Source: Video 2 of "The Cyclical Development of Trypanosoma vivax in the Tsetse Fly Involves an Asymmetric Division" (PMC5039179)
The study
The authors feed teneral male tsetse flies (Glossina morsitans morsitans) on mice infected with T. vivax strain IL 1392, dissect the flies at different days afterwards, and examine where the parasites are, what forms they take and how they multiply.

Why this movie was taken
It is part of the basic description of infected flies, cited where the paper describes parasites in the mouthparts. It is a single transmitted-light view of dissected fly tissue in saline, apparently with no fluorescent marker or stain, so colours do not report anything. The companion Movie S1 shows the labrum in the median region of a proboscis; this one is probably also the proboscis, but its own caption is not available, so the exact mouthpart and the day after the infected meal are unsure. Frame interval and scale are not given.

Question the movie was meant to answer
Where are the parasites in the mouthparts of an infected fly, how are they arranged, and how do they move?

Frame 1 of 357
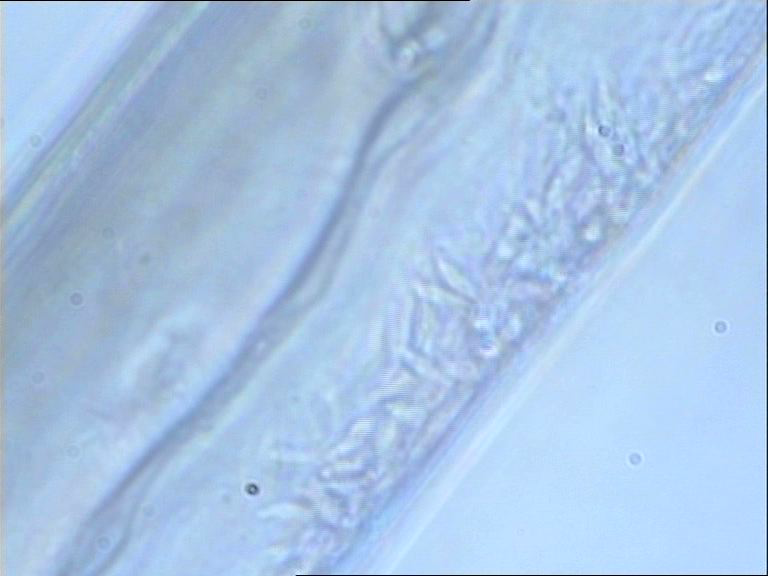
This is the labrum of a dissected tsetse proboscis, colonised by Trypanosoma vivax. The fly's bulbous structure, winding cord and an oval body match those in the companion movie of the labrum's median region, so the view is of the same place at higher magnification. The labrum forms the food canal through which the fly draws blood, while the slender hypopharynx delivers saliva into the host. From other work, T. vivax completes its whole fly cycle in the proboscis, its epimastigotes multiplying while attached to the food-canal wall before some enter the hypopharynx as infective metacyclics (PMC5606065). Anchorage is by the flagellum, through hemidesmosome-like plaques, and should resist the flow of each blood meal. The movie asks where the parasites sit, how they are grouped and how they move.

Here the infection is already heavy. Slender, tapered cells, seen by refraction alone, crowd along one wall in a nearly continuous band several cells deep, and many point obliquely into the clearer space beside it. In places they fan out from a shared base, as expected of clustered, anchored epimastigotes, perhaps built up by division in place. Flagella, nuclei and kinetoplasts are not resolved, so stage and attachment remain inferences. The cord and its bulb belong to the fly, perhaps a nerve with a sense organ, a trachea or a fold of cuticle. One still frame cannot show whether the parasites are beating.

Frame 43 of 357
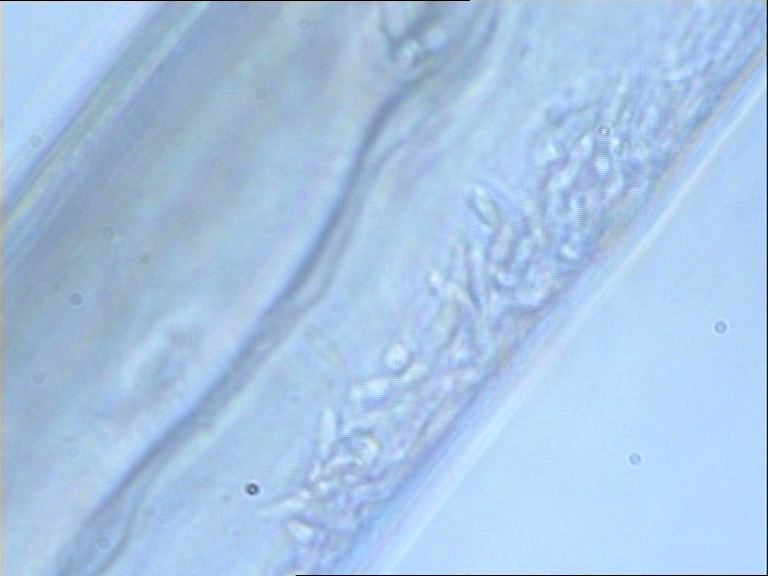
The parasites are alive and beating, and the colony keeps to its wall while its members move. Between the two frames almost every cell in the band changes its lean or curvature, and the inner edge breaks into tufts with deeper gaps, yet the band neither spreads across the space nor slides along the wall. The fly's wall and central cord stay still, so the parasites make this motion themselves rather than drift of the tissue or flow of saline.

Free ends that sway while the bases stay crowded at the wall strengthen the case for anchorage. Probably the flagellum is fixed to cuticle or to neighbouring flagella, so its beating bends and swings the cell body instead of propelling it. Neighbours often lean together, perhaps through crowding and shared fluid drag.

One faint, slender cell lies out in the clearer space near the cord. It can be followed back to the thin process that reached from the band, which swings over the second half of the interval with its outer end always near the cord. A swimmer would not linger like this, so it is probably a long cell tethered out of focus, although its base is hidden.

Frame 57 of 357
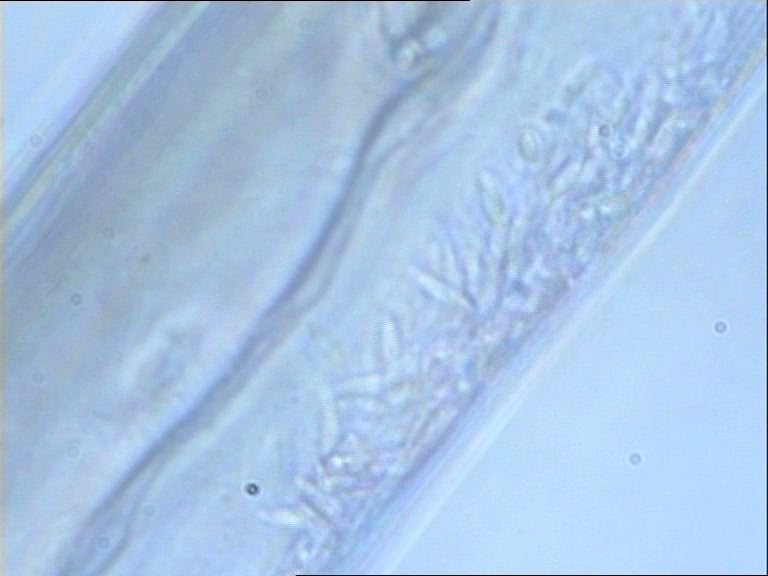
The anchored parasites keep pivoting about their bases, and over this interval many swing out from the wall, so the middle of the colony now looks like a comb of slender bodies with free tips in the lumen. Along the inner edge, one cell that looked short and rounded gradually becomes an upright spindle in nearly the same place, while farther along the band an oval profile appears. These are probably tapered cells tipping between end-on and side-on views, not a change of stage or a division. Several narrow bodies diverge from one small region, and a leaf-shaped neighbour sways but stays put, which fits fixed bases and mobile ends. Adjacent cells turn through different angles, so any coordination is loose and local.

The faint slender cell near the cord keeps its place while dimming and sharpening, which weakens the free-swimmer reading. It is more likely tethered outside the focal plane, although a resting cell remains possible. No parasite clearly leaves the colony.

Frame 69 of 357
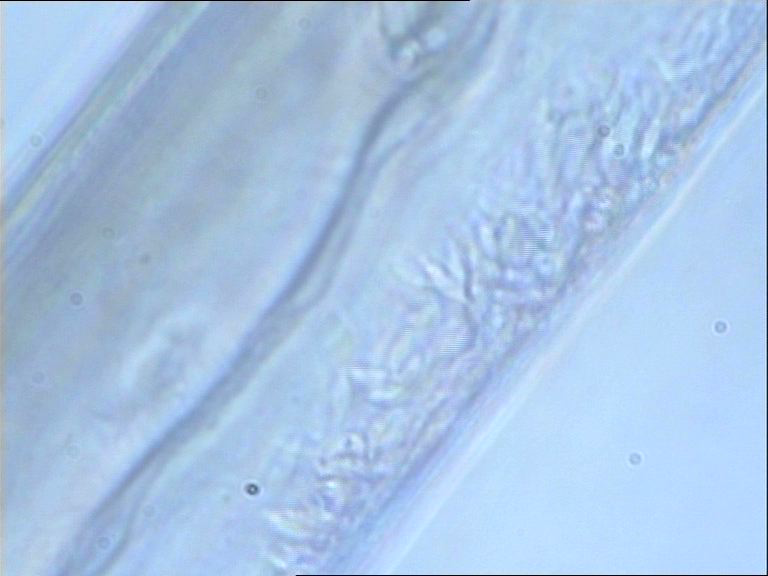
The colony keeps beating in place, and the cells now move as small local groups. In the part of the band nearest the bulbous fly structure, a jumble of short and rounded profiles gives way to elongated bodies leaning roughly the same way, a slant that then persists while individual cells keep shifting. Crowded neighbours probably push and drag each other into alignment; a true shared beat is not shown.

The oval cell on the inner edge holds its place at first, then fades within a few frames without a visible swimming path. It most likely tilted or swung out of focus, though an unseen departure is possible. The upright spindle also stays put, then tips over late, so the colony's middle loses some of its comb shape. Nearby, the V-shaped fan keeps its base while its arms rearrange, again favouring anchorage.

Fine striping over two patches at the end is a video-scan artefact of fast motion, suggesting that some cells there are beating vigorously.

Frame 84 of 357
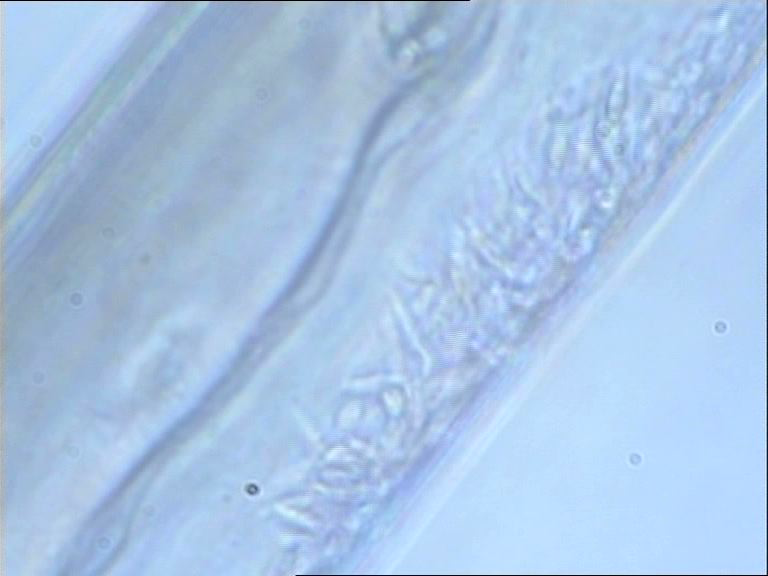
The colony keeps remodelling its inner edge by swinging cells in place, and the comb posture proves reversible. After the middle lost some of that shape, slender bodies there stand up again in a roughly parallel row, hold it for several frames, then become disordered late in the interval. A posture that returns in the same stretch of band is what rooted, flexible cells would produce.

The notch between the middle and the tuft nearer the bulbous fly structure fills with slender tips, probably as neighbours lean in or come into focus; division or recruitment is unlikely over so few frames.

Farther along, a small rounded profile stays nearly in place, then gives way to larger oval outlines. These are probably cells tilted or curled toward the viewer, although this view cannot exclude rounded or dividing forms. Beside them, one long, tapered cell finally reaches well into the lumen while its base remains in the band, so reaching out is not the same as leaving.

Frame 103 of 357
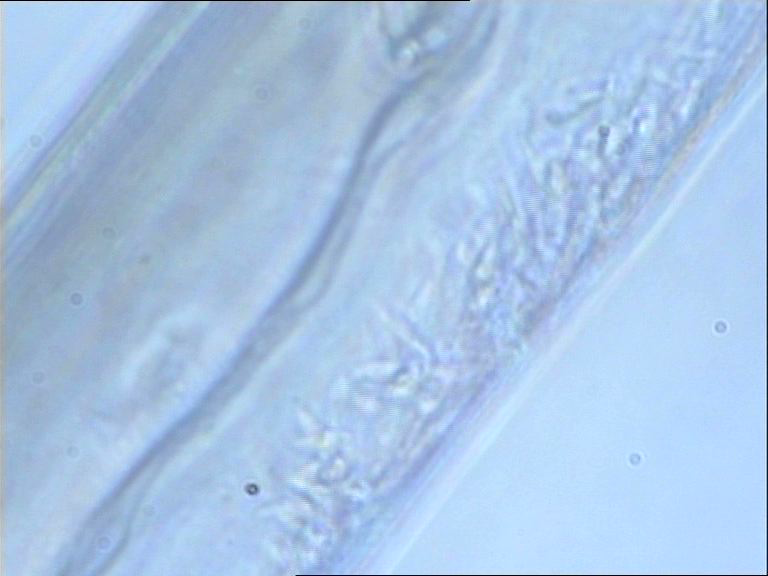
The colony stays rooted while alignment within it forms and dissolves. The half nearer the bulbous fly structure briefly raises a row of fairly evenly spaced, pointed tips, like saw teeth, then loses that regularity and ends with many long bodies slanting together into the lumen. This resembles the start of a metachronal wave, but no crest can be followed along the band, so local crowding and fluid drag remain the simpler explanation.

Farther along, the large oval outlines give way to spindles in the same patch, favouring tilted or curled cells over a lasting rounded stage. The long cell beside them gives the clearest sign of a tether so far: its bent base hardly shifts in the band while its free part swings from a slant to nearly straight out.

At the inner edge near the bulbous structure, a dark, elongated profile seems to lie across the slant of its neighbours. Its outer end is a fixed dark mark, present since the first frame and at the same site in the companion movie, so only the changing inner part is likely to be parasite. No parasite is seen swimming away.

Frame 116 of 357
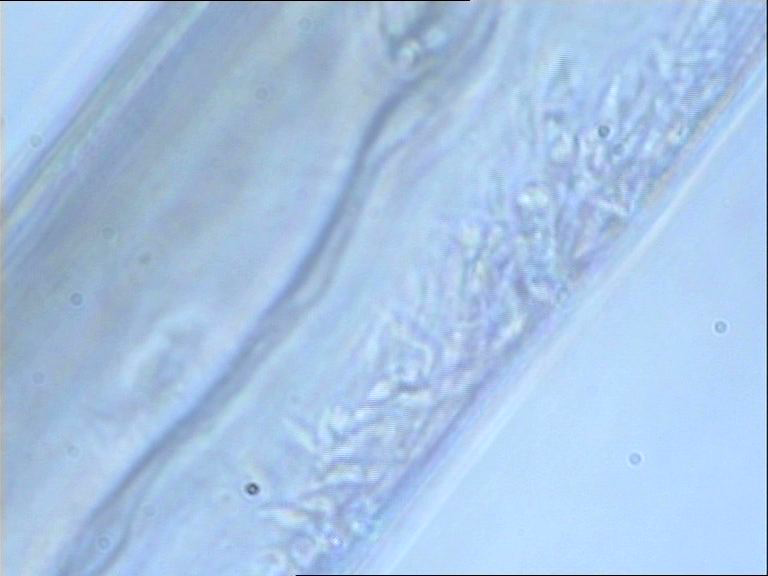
The colony stays rooted while its aligned half breaks up again. Nearest the bulbous fly structure, long bodies first lie side by side in a common slant, then lose it midway as bright, rounded profiles appear among them. Two of these persist through several frames in nearly fixed places. They are probably cells tipped end-on or curled, as with the earlier ovals, but a rounded or dividing form would look similar because nuclei and kinetoplasts are unresolved.

The dark profile lying across its neighbours comes and goes: its inner part blurs away, returns and is lost again, while the fixed mark at its outer end stays. Different cells passing that mark could produce this, so it says nothing firm about one bent cell or its tether.

Farther along, the long, elbowed cell still stands out into the lumen from the same base, though it grows fainter toward the end, while cells beyond it change from a jumble to bodies leaning together. Anchorage therefore holds for many frames even as neighbours are rearranged, and the different stretches change posture at different moments, so the beating still looks locally organised.

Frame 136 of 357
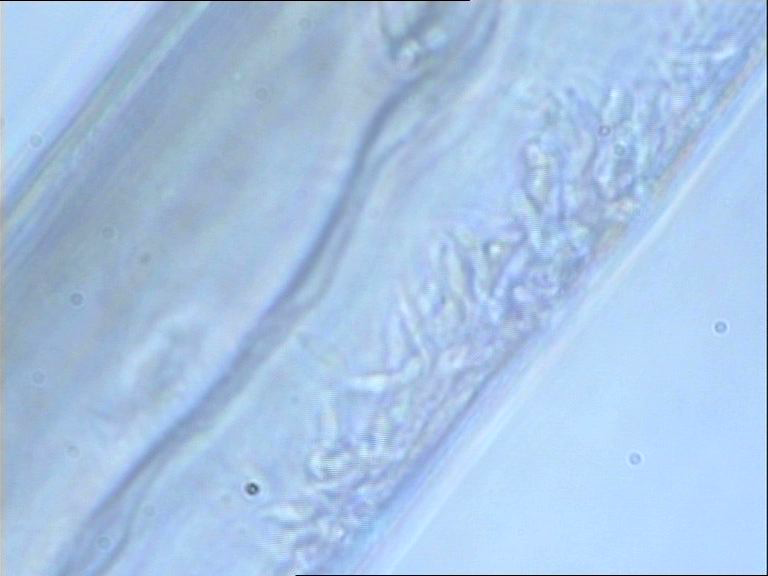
The colony stays rooted while its cells gather into separate tufts, and the notch between the middle and the tuft nearer the bulbous fly structure opens again. The rounded profiles that had occupied it shrink or fade, and nearby slender bodies end leaning apart, so its earlier filling was probably a passing change of posture or focus.

At the edge of that tuft, an oval profile appears midway and holds nearly the same place for several frames. It ends as the tip of a longer, upright outline, which favours one tethered cell tilting from end-on to side-on, although two overlapping cells would look similar.

Farther along, several cells curve around one another into a looped cluster, hold that form briefly, then straighten into a slanting tuft. Flexible bodies bending against crowded neighbours would do this; lasting rounded forms would not. Beside it, one pointed cell ends reaching sideways into the lumen, its base still in the band.

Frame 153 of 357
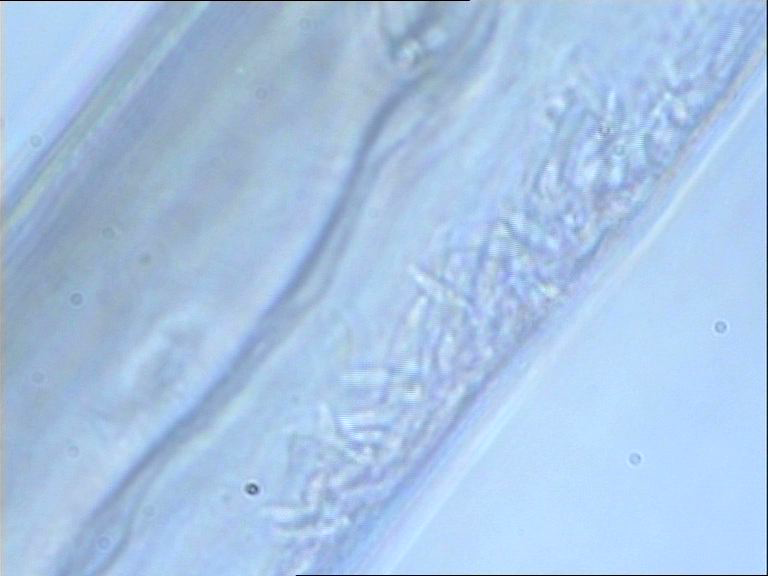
The rooted colony swings much of its middle into a new posture, with slender bodies going from curved and uneven to upright, then splaying at several angles. Late in the interval, one straight, pointed cell reaches from this group into the lumen and holds roughly that pose, with its inner end still among its neighbours. A tether would allow this reach without escape, although the attachment itself is hidden.

At the edge of the tuft nearer the bulbous fly structure, the oval-tipped outline narrows into a pointed spindle, then blurs and bends away. This supports tilting of a flexible cell over a stable rounded form, though overlap remains possible. By the end, bodies there curve around a bright, rounded patch, probably crowded cells seen partly end-on.

Farther along, compact oval outlines give way to several side-by-side bodies reaching into the lumen. Neighbours again align locally, but no wave travels along the band and no parasite clearly departs.

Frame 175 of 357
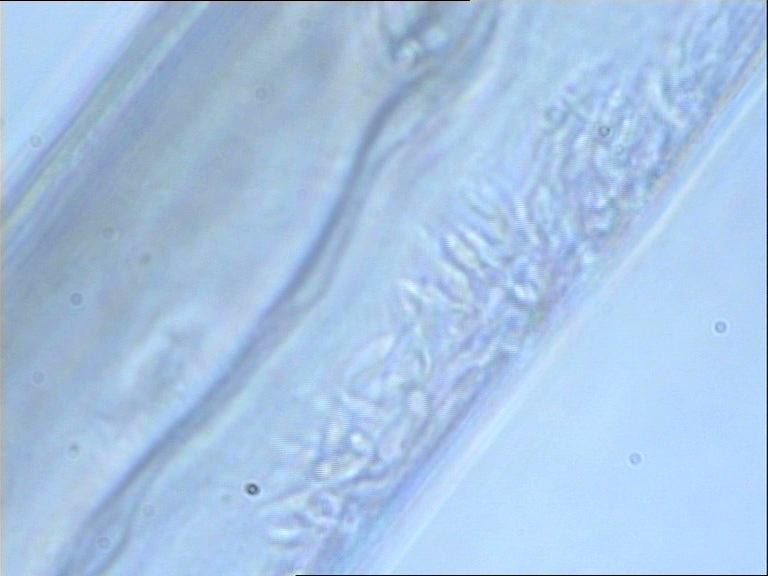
The rooted colony pulls its middle back into a comb, more regular than before. Short, uneven tips lengthen late in the interval into a row of roughly parallel, evenly spaced bodies slanting into the lumen, and they hold that slant through the last few frames. Neighbours spaced this closely probably align through contact and fluid drag. The row appears along its length at about the same time, so this still does not show a travelling wave.

In the tuft nearer the bulbous fly structure, the bright, rounded patch sharpens into an oval with curved bodies around it, stays put for several frames, then gives way to slender, side-by-side outlines. That again favours cells seen partly end-on over a lasting rounded form.

The straight cell that reached into the lumen keeps its place at first, then is lost among pointed neighbours without a visible swimming path. Farther along, side-by-side bodies broaden into leaf-like and oval profiles, probably by tilting, while the band keeps to its wall.

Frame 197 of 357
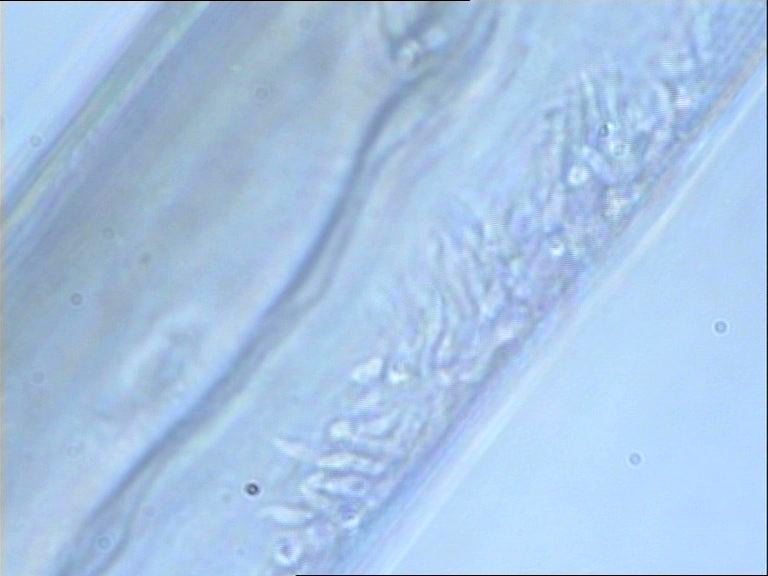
The rooted colony sorts into three groups of cells, each with its own lean. In the middle, the comb keeps its slant for the first half of the interval, then its bodies swing steeper, toward the bulbous fly structure, and look thinner and fainter. Cells in the tuft nearest that structure first lengthen side by side, then arch around a bright patch, and end as a row of slender tips with small, bright, rounded profiles nearer the wall. Those profiles sharpen only late, so they are probably cells seen end-on, although curled or dividing forms would look similar.

Farther along, a jumble resolves late into plump spindles lying side by side and pointing into the lumen, with two compact, bright profiles at the inner edge beside them. Neighbours match each other while adjacent groups differ, which fits local alignment by contact and fluid drag better than one colony-wide beat. No cell is seen swimming free.

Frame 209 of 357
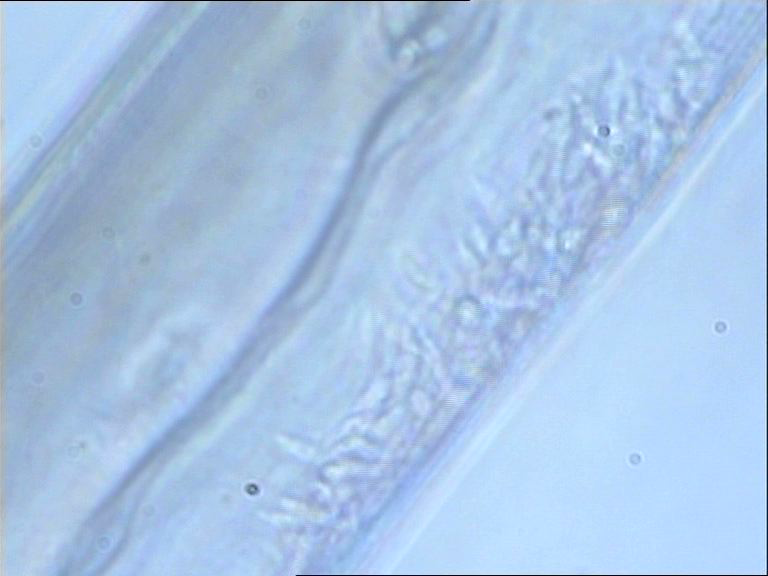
The rooted colony loses its comb, and the middle opens into a gap between two tufts. The parallel bodies hold their slant briefly, then swing apart within a few frames. Along the new gap, one faint, elongated cell stands out in the lumen from midway and barely shifts until the end. Its link to the band is not visible, so it could be a resting detached cell, but a swimmer should have moved on; a tether below the focal plane is more likely.

Behind it, a bright, ringed profile appears late and stays put, probably a cell seen end-on, though a curled or dividing form remains possible. In the tuft nearest the bulbous fly structure, the row of tips breaks into short, mixed outlines and its rounded profiles mostly fade, favouring tilt over a lasting stage.

Farther along, the two compact profiles give way to pointed, then slender bodies, while one pointed cell nearby holds its reach throughout. Cells within one colony therefore differ greatly in how much they move.

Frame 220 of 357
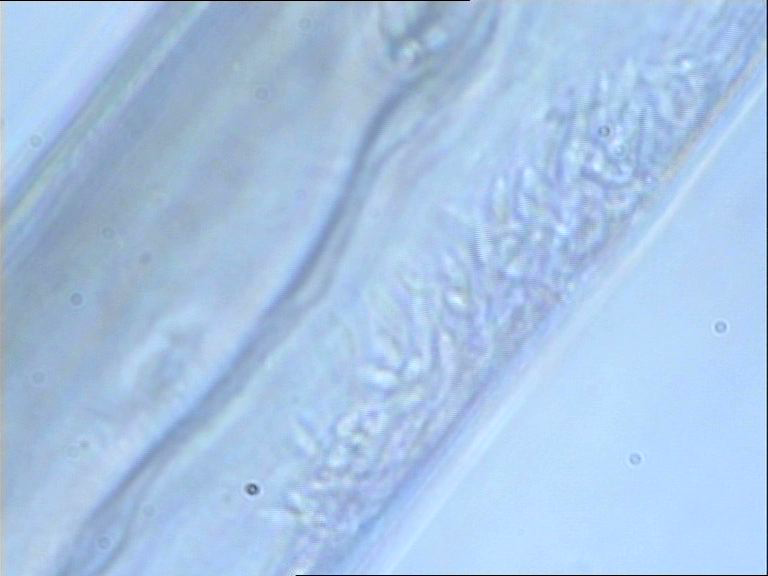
The rooted colony rebuilds its comb, and the gap in its middle partly closes. Beside the gap, on the side toward the bulbous fly structure, several spindles stand up midway and stay upright, side by side, to the end. Slender bodies then rise across the gap itself, so existing cells swinging or coming into focus can fill it without division or recruitment.

The bright, ringed profile flattens, rounds up, then becomes the base of an upright, tapered outline in nearly the same place. This favours one cell tilting from end-on to side-on, although an overlapping neighbour could contribute. The faint cell in the gap does not rest: it shifts and tilts steadily away from the bulbous structure, its free end moving farthest and its inner end passing behind the band. A slow swing about a hidden base fits this, making a resting, detached cell unlikely, although slow gliding is not excluded.

Farther along, the pointed cell that had held its reach finally swings more upright late on, so its stillness was a pause. Around it, plump spindles give way to rounded profiles, probably by tilting, and no cell visibly swims free.

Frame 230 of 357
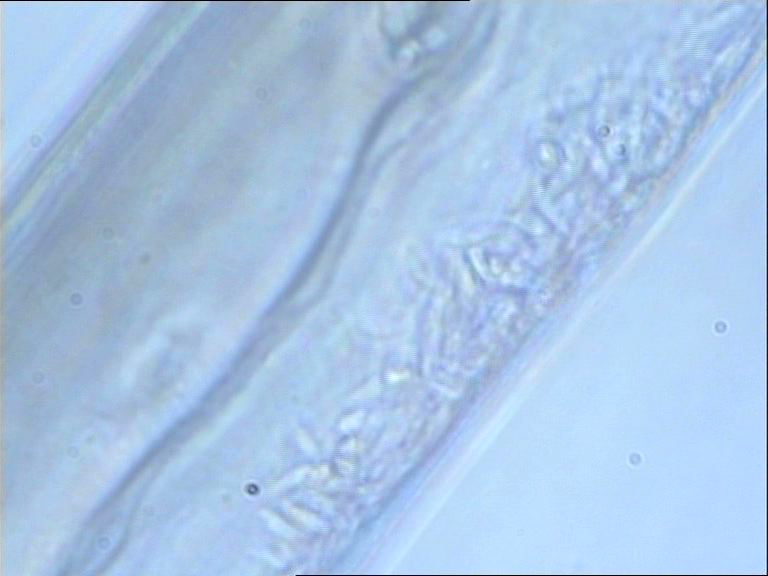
The rooted colony lets its comb collapse, and the middle cells bend around one another. The spindles beside the former gap stay upright for about half the interval, then lose their parallel order. Nearby, bodies curl into a loop around a bright centre, hold it for a few frames, then sharpen it into an angular outline. Flexible cells bending against crowded neighbours would do this, as in the earlier loop.

In the tuft nearer the bulbous fly structure, an upright spindle shortens into an oval and ends as a ringed, rounded profile at the inner edge. This reverses the earlier ring-to-spindle change, so tilting toward the viewer again explains it better than rounding up or division.

The faint cell from the former gap keeps tilting until it lies sideways as a very thin process along the lumen edge, its inner end joining the band. Because it can be followed down frame by frame without leaving the colony, it is probably a tethered cell completing a wide swing and seen ever more narrowly, rather than a free flagellum. Farther along, rounded outlines give way to side-by-side spindles, with no visible departure.

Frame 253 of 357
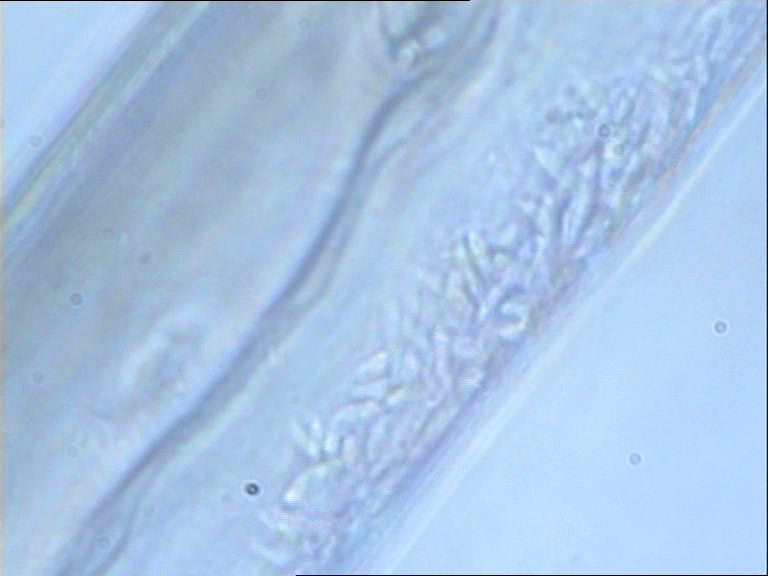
The rooted colony untangles its middle and rebuilds the comb. The loop of curled cells opens within a few frames into side-by-side spindles, which keep a common slant toward the lumen through most of the interval while their spacing and curvature keep shifting. Bending against neighbours is therefore elastic and reversible.

Behind this row, close to the wall, a bright, rounded profile appears and stays in nearly the same place to the end, passing from oval to angular to an open, hooked outline. The hook suggests a cell curled on itself rather than simply seen end-on, although overlapping or dividing cells remain possible.

In the tuft nearest the bulbous fly structure, the ringed profile becomes a teardrop, then fades as pointed tips take its place, again favouring tilt over a lasting round stage. Farther along, a slender cell reaches straight into the lumen midway and is later lost among plumper neighbours, with no visible swimming path.

